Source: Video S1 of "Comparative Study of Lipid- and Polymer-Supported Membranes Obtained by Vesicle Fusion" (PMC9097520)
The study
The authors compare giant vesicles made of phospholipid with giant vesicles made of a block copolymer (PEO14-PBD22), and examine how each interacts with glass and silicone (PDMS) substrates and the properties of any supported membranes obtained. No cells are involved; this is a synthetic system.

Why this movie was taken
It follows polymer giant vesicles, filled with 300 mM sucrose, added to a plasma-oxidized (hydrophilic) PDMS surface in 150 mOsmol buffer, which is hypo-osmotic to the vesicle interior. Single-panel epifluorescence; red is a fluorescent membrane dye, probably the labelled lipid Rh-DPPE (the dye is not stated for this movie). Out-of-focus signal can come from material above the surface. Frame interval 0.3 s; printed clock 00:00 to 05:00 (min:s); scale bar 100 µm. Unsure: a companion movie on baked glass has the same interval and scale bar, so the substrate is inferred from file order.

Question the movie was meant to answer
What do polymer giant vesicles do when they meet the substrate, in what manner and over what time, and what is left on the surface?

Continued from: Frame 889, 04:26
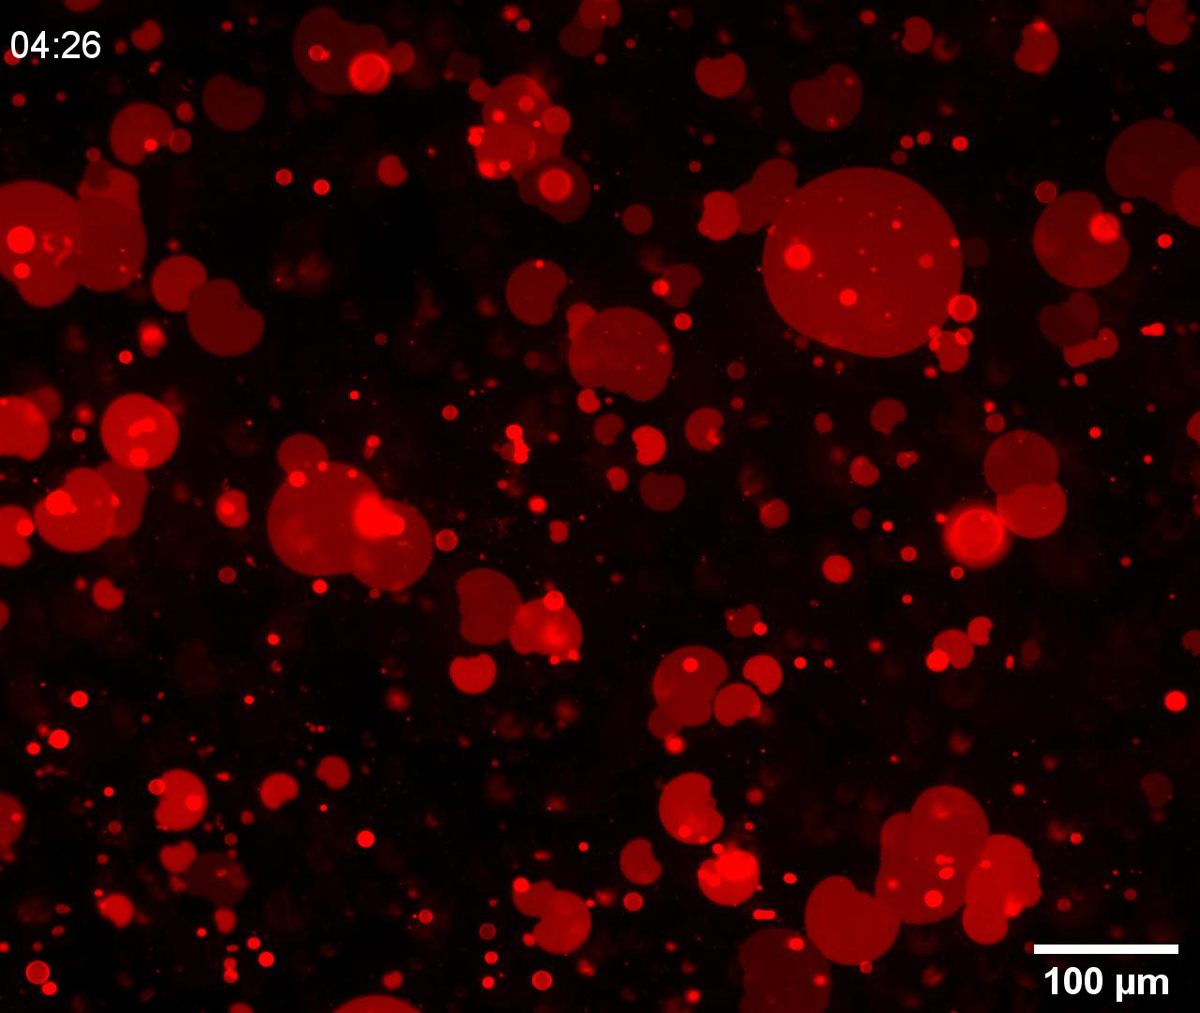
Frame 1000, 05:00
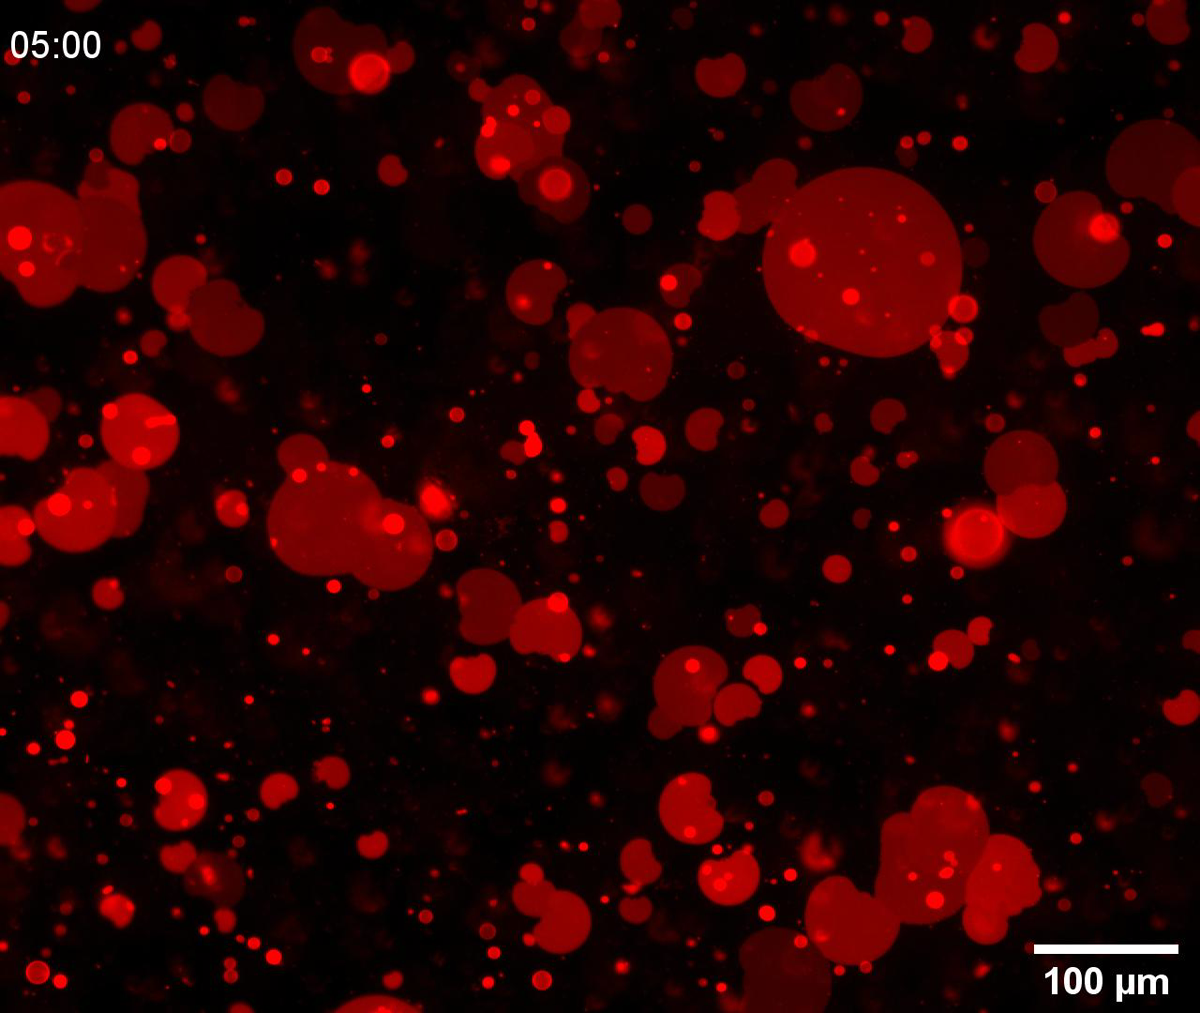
The conversion is still tailing off rather than finished: about five small polymer vesicles waiting on bare PDMS or at a sheet margin become patches in these 34 seconds. The one at the right edge opens by about 04:43, from roughly 15 to 27 µm wide. Another at lower left opens between 04:43 and 04:48, from about 12 to 21 µm, leaving a notch, and a small rimmed vesicle at lower centre also becomes notched.

Passing membrane again fails to join the deposit. The bright vesicle on the mid-left sheet slides about 40 µm and clears its edge, leaving a smaller vesicle behind. At lower centre, blurred membrane drifts off a patch that stays whole. Weak attachment through the PEO brush remains the likely reason.

The large bright vesicle by the right-hand pair stays intact. After five minutes the surface holds separate or abutting patches, many still notched, with wide bare gaps, so single-vesicle rupture has not produced a continuous membrane: membrane of all kinds lies over only about a quarter to a third of the field.

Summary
PEO14-PBD22 vesicles sink under their sucrose load, stop on the PDMS and wait. They then burst and flatten, probably because adhesion and osmotic swelling raise membrane tension until a pore opens. Some sheets were already present at 00:00. Flow carried intact vesicles across the surface until the first recorded rupture, near 00:12. Others followed singly or in groups, including six between about 00:32 and 00:38. Roughly one vesicle burst every two seconds until about 01:55, then every three to seven seconds up to 05:00, increasingly among small vesicles; about a hundred sheets formed in all.

Rupture was complete within a fraction of a second. Several frames catch the intact vesicle and the finished sheet in one exposure, with no intermediate shape. Waiting times, in contrast, ran from seconds to minutes. The rimmed vesicle near mid-field stopped at about 00:07 and burst near 02:10, after about two minutes with almost no change in width. A large bright vesicle at right had stopped by about 00:35 and was still whole at 05:00. Well-isolated sheets were about 1.5–1.75 times as wide as their vesicles and mostly covered about 60–80% of an unrolled sphere's area. This fits one membrane layer better than a flattened double layer, with some membrane lost, relaxed or overestimated through defocus. By 05:00 the patches were separate or touching, with wide gaps.

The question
The movie answers the question clearly for outcome and timing, but only partly for mechanism. Polymer vesicles adhere intact, then rupture individually in single bursts after variable delays, leaving flat membrane patches. The frames at 00:12, 00:15 and 00:22 show the transition, 00:38 and 01:55 its spread, and 05:00 an incomplete covering. Many patches are notched over the old footprint, suggesting off-centre pores; rounder ones suggest more symmetric opening. The pores themselves are unresolved. The companion movie shows the same notched and round patches, so this behaviour is not peculiar to one preparation. Tension and membrane fluidity were not measured, and the substrate is inferred from file order, so the roles of osmotic stress and hydrophilic PDMS need controls.

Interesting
Notches barely heal. The notched patch present at 00:00 keeps its indentation to 05:00. Persistence is clear; the cause is not. Adhesion or entangled polymer may pin the edges. FRAP could test fluidity, and chains of different length could test edge relaxation.

Vesicles over sheets often stay whole, while many on bare PDMS burst, and those straddling a sheet's edge spread mainly onto the bare side. PEO brushes may weaken adhesion and limit deposition to one layer. I am moderately confident, since vesicle size and tension also vary. Adding fresh vesicles to pre-coated and bare areas, with interference microscopy of contacts, would test this.

Junction crescents appear when a vesicle bursts against an older sheet. The one in the upper cluster is about as bright as the two sheets added together, good evidence for one layer lying on another. Their fates differ: two draw together into a round, vesicle-like body that stays on the seam, while others narrow and disappear over about 40 s to two minutes. Excess membrane that cannot reach bare PDMS therefore seems to slide back or close up into a new compartment. Whether the sheets fuse is unknown. Two vesicle populations with different dyes would show mixing, FRAP across the seam would show continuity, and AFM would measure overlap.

